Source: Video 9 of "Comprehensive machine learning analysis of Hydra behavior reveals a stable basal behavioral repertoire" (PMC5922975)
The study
The authors film freely behaving Hydra (AEP strain of Hydra vulgaris) in a dish under a dissecting microscope, extract motion and shape features from the videos, and use machine learning to classify behavior.

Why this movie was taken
It illustrates the feature extraction step. Four short clips play side by side, each an example of a different behavior class; which class is which is withheld here. Upper row: original videos, lit from the side so the animal is bright on a dark background (no fluorescent marker). Lower row: the same clips with computed overlays. Red marks detected interest points, sampled densely on a regular grid; green marks dense trajectories, the paths of points followed from frame to frame by optical flow. Hydra has a body column with tentacles around the mouth at one end and a foot at the other. Recording was at 5 Hz; the clips last about 2 s and a clock in seconds is printed top left. No scale bar. Whether the upper clips were already rotated and rescaled is not stated.

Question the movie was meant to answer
Where are points detected and trajectories drawn in each clip, and how do they relate to the animal's movement?

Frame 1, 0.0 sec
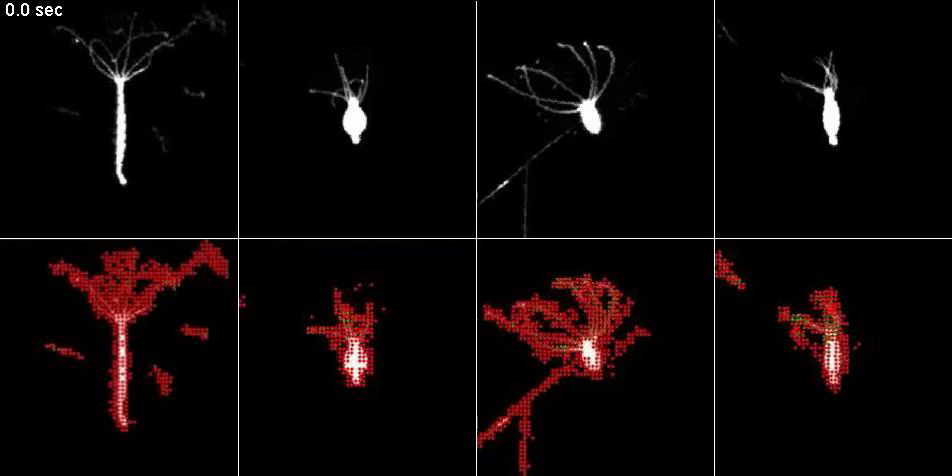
Each Hydra is a water-filled tube of two epithelial layers on an elastic mesoglea, with tentacles ringing the mouth and an adhesive foot at the other end. From other work, ectodermal epitheliomuscular cells carry lengthwise contractile fibres that shorten the animal, and endodermal cells carry circular fibres that narrow and lengthen it. Diffuse nerve nets coordinate both against the fluid in the gut cavity. The analysis asks whether the resulting deformations can be read from local motion.

The first animal is extended, its column long and thin beneath a spread tentacle crown, so its longitudinal fibres are probably relaxed. The second is shortened into a rounded body with a narrow foot end and short tentacles. The third has long, arching tentacles on a column that looks compact, either because it is contracted or because it leans toward or away from the viewer. The fourth is spindle-shaped, with its tentacles mostly gathered above the mouth. One frame cannot tell whether these postures are held or changing.

Interest points cover columns and tentacles, but also debris and filaments, so they report image texture rather than activity. Only sparse, short trajectories appear, clearest in the tentacles of the fourth animal, hinting that movement there may come first. Saturated brightness hides detail inside the columns.

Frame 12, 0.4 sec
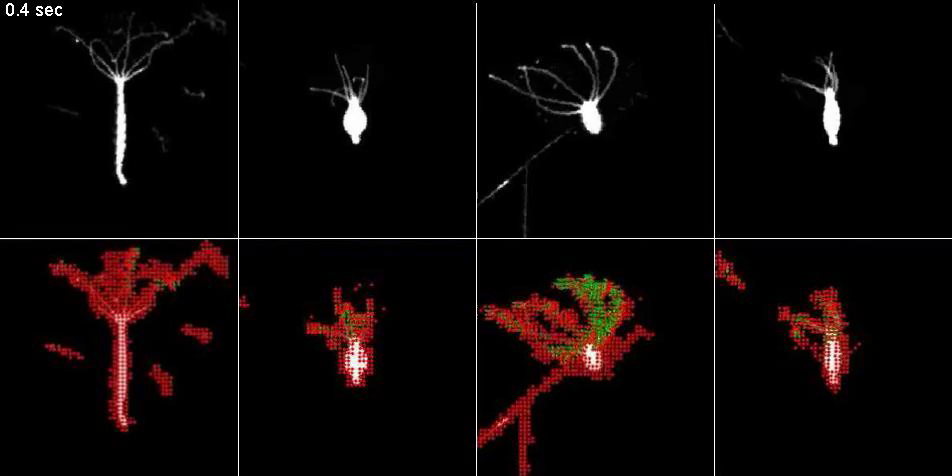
The third animal has begun to sway on its foot. Its head and all its measured tentacle tips shift the same way by small amounts, the upright tips most and the outstretched ones least, while the foot end stays in place. The tentacles keep their arch, so they are being carried rather than shortened, and the column looks only slightly shorter. Trajectories fill the upright tentacles but are sparse along the outstretched ones, probably because those slide nearly along their own length, where optical flow has little to follow. The filaments beside the animal stay still and gain almost no tracks, which excludes dish or camera movement. A fixed foot also argues against drift of the whole animal. Unequal contraction of ectodermal longitudinal fibres around the column could tilt the head this way; a push on the crown by moving water is not excluded.

The first animal holds its extended posture, with a few short tracks in the tentacles. The second and fourth move their tentacles only slightly, and neither column visibly changes length. The earlier hint that the fourth animal would lead is not supported: the third shows the clearest movement. Point coverage barely changes, so trajectories are what separate motion from mere presence.

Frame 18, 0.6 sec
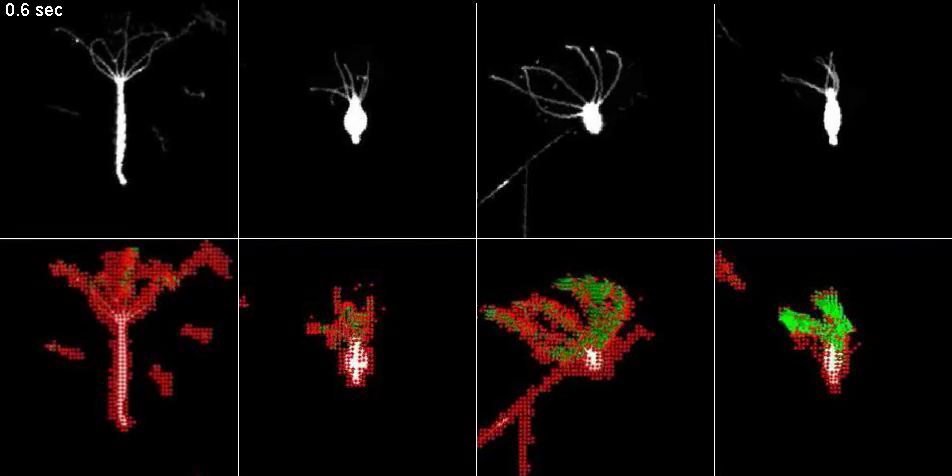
Dense trajectories have abruptly appeared on the fourth animal's tentacles. They fill both the upright group and the sideways ones and converge on the head, many running lengthwise, as expected if the tentacles are being pulled toward their bases. The debris nearby gains almost none, so the dish or camera did not move. In the original clip the tentacles have barely changed, and some tracks already lie beyond where any tentacle is visible, so the overlay probably runs ahead of it and shortening is still only probable. Such synchrony would fit nerve-net activation of the tentacles' ectodermal longitudinal fibres; a passive tug from the head is the alternative. The column has not visibly shortened.

The third animal's sway has sped up: its crown moves farther in this 0.2 s than in the previous 0.4 s, and trajectories now extend along the outstretched tentacles. Its head moves toward the fixed foot, so the column appears about a tenth shorter than at the start. The column may be tilting toward or away from the viewer, contracting, or both.

The first animal holds its extension and the second its rounded column, with only slight tentacle motion.

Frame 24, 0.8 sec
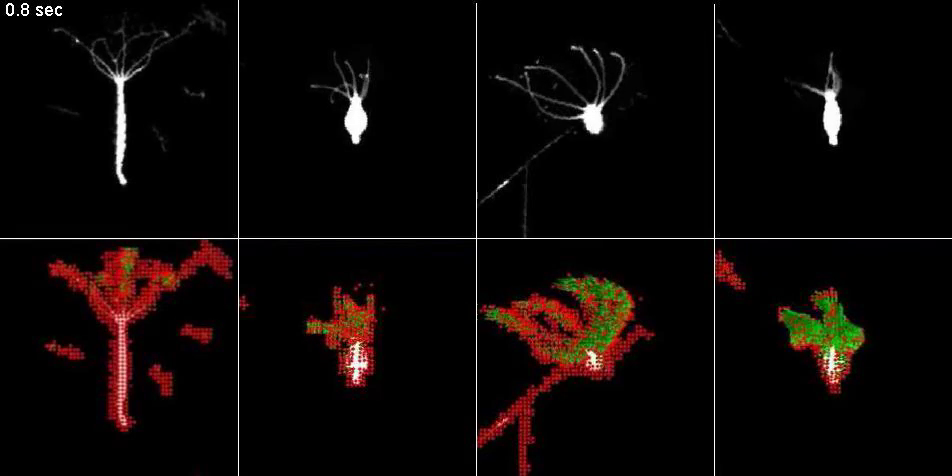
The fourth animal's tentacles are now visibly changing in the original clip: the sideways group has drawn in slightly toward the head and the upright cluster has partly come apart, leaving one tentacle tall while others form a lower, thicker bundle on the opposite side of the head. The tentacle that arched toward the sideways group has left its place, so the response combines rearrangement with probable shortening. Unequal contraction of ectodermal longitudinal fibres around and along each tentacle could do both; foreshortening may exaggerate the shortening. Trajectories form a broad sheet around the head, with a lobe on the bundle's side that reaches farther out than any tentacle yet visible there, so the overlay is ahead of the clip. The column keeps its length to within a few per cent, so the response is still largely confined to the tentacles, arguing against a passive tug from a contracting body.

The third animal's upright and outstretched tentacles shift the same way as its head sinks toward the fixed foot. Its column now looks about a fifth shorter than at the start and slightly wider, so a tilt toward or away from the viewer, contraction, or both accompany the sway. The second's tentacles lift slightly and its head has just begun to rise; the first holds its extension.

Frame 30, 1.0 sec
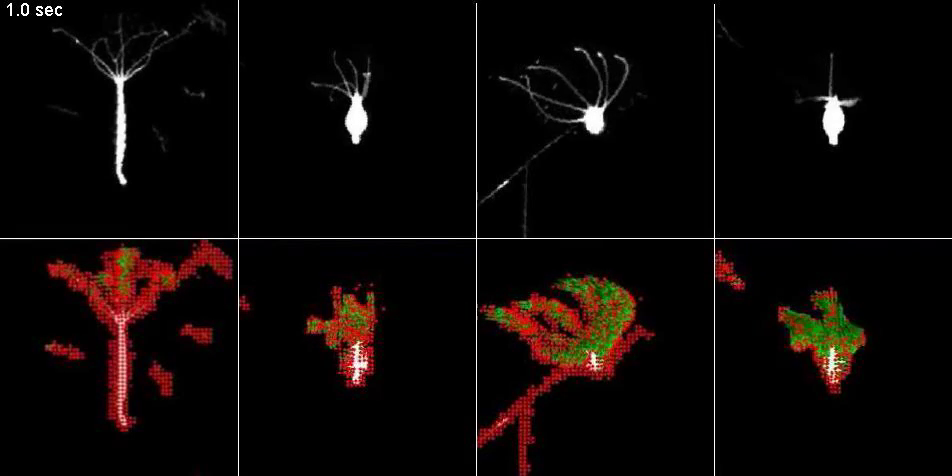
The fourth animal's body column has joined the response: it is visibly shorter and wider, with the head drawn about an eighth of the column's length toward a foot that stays in place. This fits ectodermal longitudinal fibres shortening the tube while the gut fluid pushes its wall outward. The column lagged the tentacles by about one recorded frame (0.2 s), so the earlier reading of a tentacle-confined response held only for its start.

Its side tentacles now lie nearly perpendicular to the column, one group short and thick, while one tentacle remains upright. Drag on a sinking head should leave tentacles trailing behind it, so active bending or flaring of their bases is more likely. Few trajectories mark the column despite its shortening, probably because its saturated interior gives optical flow little to follow.

In the third animal, the head and crown keep moving the same way over the fixed foot, and the column looks about a quarter shorter than at the start and slightly wider. A body leaning toward or away from the viewer, or contracting as it leans, fits this better than drift. The second animal's head is rising over its fixed foot and its body is narrowing slightly, the first sign of elongation; the first remains extended.

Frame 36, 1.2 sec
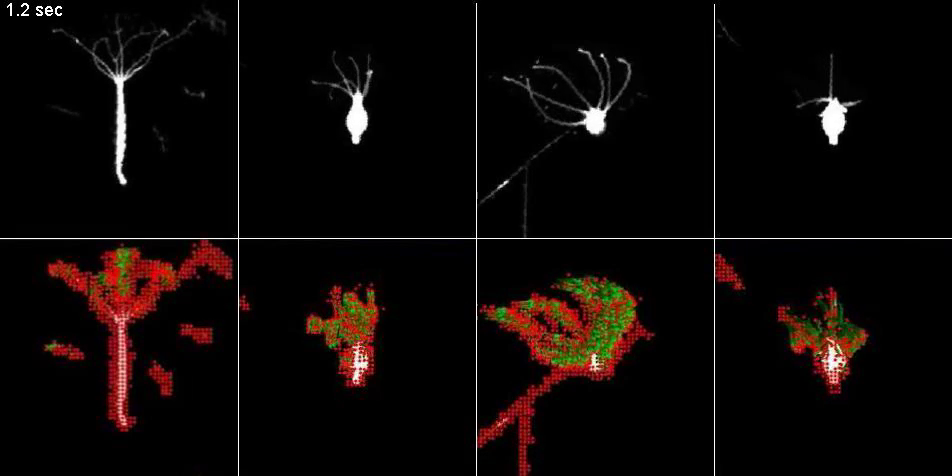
The fourth animal is still contracting, but its fast phase is ending. Its head sinks only slightly farther toward the fixed foot while the upper column grows broader and rounder, as expected when shortening ectodermal fibres act on trapped gut fluid. Some tentacles are now blunt stubs against the head, so true shortening is better supported than foreshortening alone. Two thin tentacles still reach to either side, one with its tip slightly lowered, and one stays upright at about its former height. Tentacle contraction is therefore uneven, perhaps because activation or mechanical load differs between them. Trajectories around the head have thinned, consistent with slowing, although rapid shape change may also make optical flow lose points.

The third animal's head and crown keep shifting together over its fixed foot, and its column now looks about 30% shorter than at the start, so the lean or contraction is continuing. The second animal is elongating: its head has risen, its body has narrowed and its tentacles ride up with the head, while the foot stays put. Endodermal circular fibres, or relaxing longitudinal ones, could produce this. The first holds its extension. A few tracks appear on debris beside it, which has itself shifted slightly, so its own sparse tracks need not mean active contraction.

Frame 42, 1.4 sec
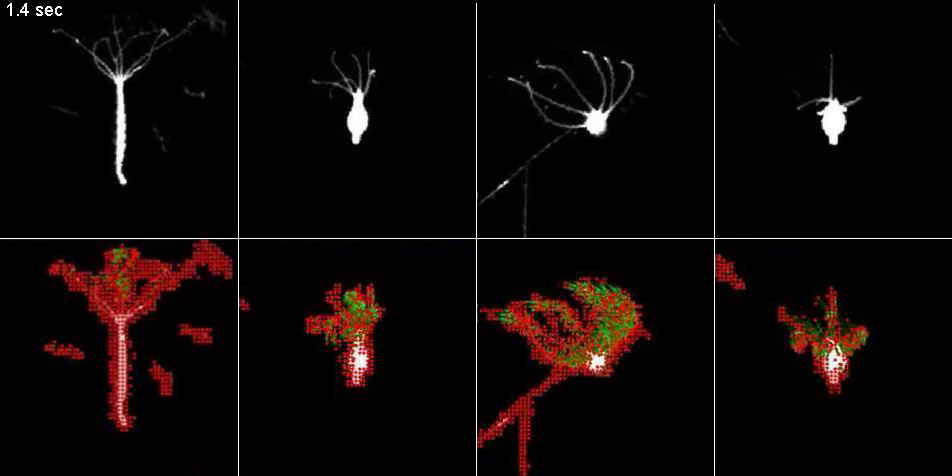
The fourth animal has reached a plateau and is holding its contraction: the column stays short and broad over the fixed foot, and the head hardly sinks farther. Trajectories around the head keep thinning, which supports slowing over simple tracking loss. Ectodermal longitudinal fibres are probably still under tension, because a column re-extended by relaxation and endodermal circular fibres would be lengthening, and it is not. One tentacle remains upright while the others are stubby or reach sideways, so the uneven tentacle state outlasts the rapid shortening.

The third animal's crown keeps moving the same way at nearly the same pace, although its trajectories have become sparser, so track density is not a measure of speed here. Its column now looks about a third shorter than at the start, over a foot that has hardly moved. The upright tentacles keep their length, so the body still appears to carry the crown.

The second animal's elongation continues: its column is over a tenth longer than at the start and narrower, and a slim neck is forming above its belly. The first holds its posture. Its debris tracks have vanished while a few persist among its central tentacles, where slight real motion is visible.

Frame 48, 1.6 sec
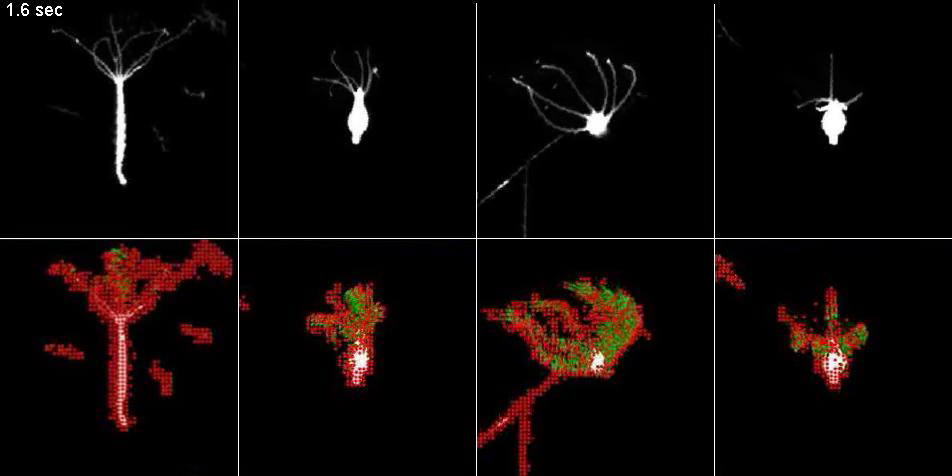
The third animal keeps swaying, and its outstretched and upright tentacles again move the same way, away from the filament, which stays put. Its head has come down close to the foot end in this view, so the column now looks nearly round. The upright tentacles keep their length and arch, as expected if they are carried rather than contracted. The longest outstretched tentacle, however, looks about a sixth shorter than at the start. A crown tilting toward or away from the viewer would shorten that tentacle and the column in view while sparing the upright ones; contraction of both remains possible. Trajectories thicken again near the base of the lowest outstretched tentacle.

The fourth animal holds its contraction, with column and foot unchanged. Its stubby tentacles now stand out slightly more from the head, and the remaining trajectories lie mainly there and along the side tentacles. The crown is probably still making small adjustments while longitudinal tension holds the column short.

The second animal keeps elongating over its fixed foot, its column about 15% longer than at the start, with the added length above the belly. In other work, a rhythmically active ectodermal nerve network fires during elongation (PMC7452734), but nothing here reports it. The first stays extended.

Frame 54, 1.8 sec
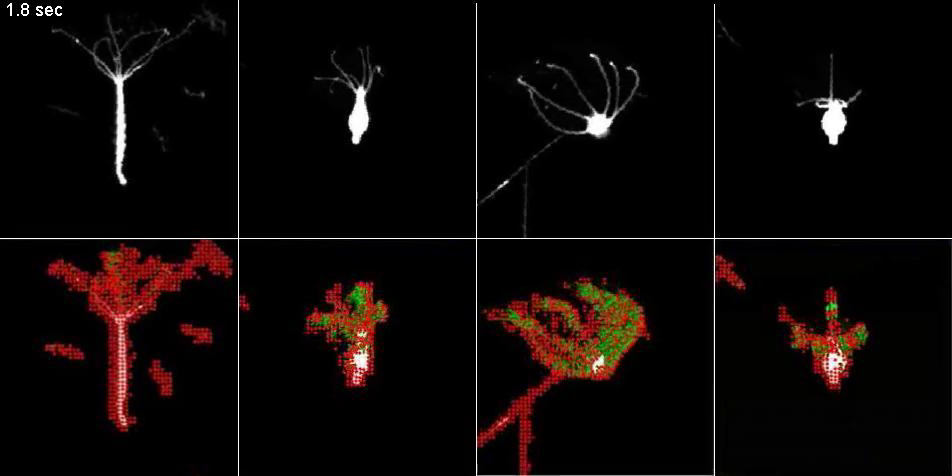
The second animal is still elongating and now leans slightly. Its column is about a fifth longer than at the start and its belly about a sixth narrower, while the foot stays fixed and the head moves up and to one side. Endodermal circular fibres squeezing the gut fluid, or relaxation of longitudinal fibres, could lengthen it; unequal tension around the column could add the bend.

The third animal continues its sway, its outstretched and upright tentacles moving the same way again, tips farther than the head, while the filament stays put. Trajectories reach out along the outstretched tentacles, so the whole crown is involved. The column's apparent length has levelled off at roughly two thirds of its starting value, and the longest outstretched tentacle looks about a fifth shorter although the upright ones keep their length. A lean of the body toward or away from the viewer over an attached foot remains the best explanation, with contraction possible too.

The fourth animal holds its short, broad column over an unmoved foot, so there is still no sign of re-extension. Its apparent stubs now resolve into small loops with a gap between them and the head. Some may therefore be curled as well as shortened, which weakens my earlier use of them as evidence for true shortening. One side tentacle lifts slightly. The first remains extended, apart from a few central tentacle tracks.

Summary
Hydra shapes a water-filled tube with two muscle layers. From other work, ectodermal longitudinal fibres shorten the column and endodermal circular fibres narrow and lengthen it, coordinated by nerve nets.

The first animal held a long, thin extension for 1.8 s, with only slight tentacle movement. The second elongated steadily from about 0.8 s: by 1.8 s its column was about a fifth longer and its belly a sixth narrower, over a fixed foot, with a slight lean.

The third swayed throughout over a nearly fixed foot, its head and crown moving together. The column's visible length fell by about a third and levelled off from 1.4 s. Its upright tentacles kept their length while the longest outstretched one looked a fifth shorter, so it probably leaned toward or away from the viewer, perhaps contracting too. What looks like the same dish appears in the paper's body-swaying example (Video 3, same crossed filaments turned by about 100 degrees), where the column also looks shorter while swinging about its foot. This suggests the clip here was rotated.

The fourth contracted abruptly. Its tentacles rearranged by 0.8 s, its column was shorter and wider by 1.0 s, and it held this shape from 1.4 s, probably under continued longitudinal tension.

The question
The movie answers this clearly for location, partly for the link to movement. Interest points cover columns, tentacles, filaments and debris throughout, and some persist where the fourth animal's tentacle had already left, so they do not report activity. Trajectories concentrate on moving parts: sparse in the first animal's central tentacles, increasing on the second's tentacles and head as it elongates, across the third's crown (from 0.4 s), and densely on the fourth's tentacles and head (0.6–1.0 s), thinning by 1.4 s as it holds. Stationary debris stays almost track-free.

The match is imperfect. Column shortening and elongation leave few tracks, probably because saturated bodies lack texture, and the third's tracks thinned at 1.4 s while its crown kept nearly the same pace. At 0.6–0.8 s the fourth's tracks reach places its tentacles occupy only at about 1.0 s, so the overlay runs ahead and exact timing should be read from the original clips. Behavior classes cannot be confirmed.

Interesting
1. The fourth animal's tentacles changed by 0.8 s, one frame before its column visibly shortened at 1.0 s. Excitation might start in or reach the tentacles first, or the column may simply respond more slowly. In other work, neurons at the tentacle base and neck fired before the rest of the body's motor circuit at the onset of body contraction, more readily under bright light, although the foot circuit fired first in contraction bursts (PMC8144215). Confidence is moderate in the order, low in the cause, at 5 Hz in one animal. Faster calcium imaging of nerve nets and ectodermal muscle would test it.

2. The fourth animal's upright tentacle kept its tip at nearly the same height while the head sank, so its visible length increased by about a fifth. It may have escaped contraction and straightened or been stretched by drag, or rotated into the image plane. I am fairly sure of the change, though its base was hidden in the cluster at first, and unsure of the cause. Two-view imaging with marked tentacle cells would separate these.

3. The second animal gained its length almost entirely above the belly, where a slim neck roughly doubled in length, while the belly narrowed and the foot region hardly changed. This suggests regional activation of circular fibres or relaxation of longitudinal ones. Confidence is fairly high in the shape change, low in the mechanism. Longer recordings with calcium reporters in each layer would tell, measuring local column diameter.

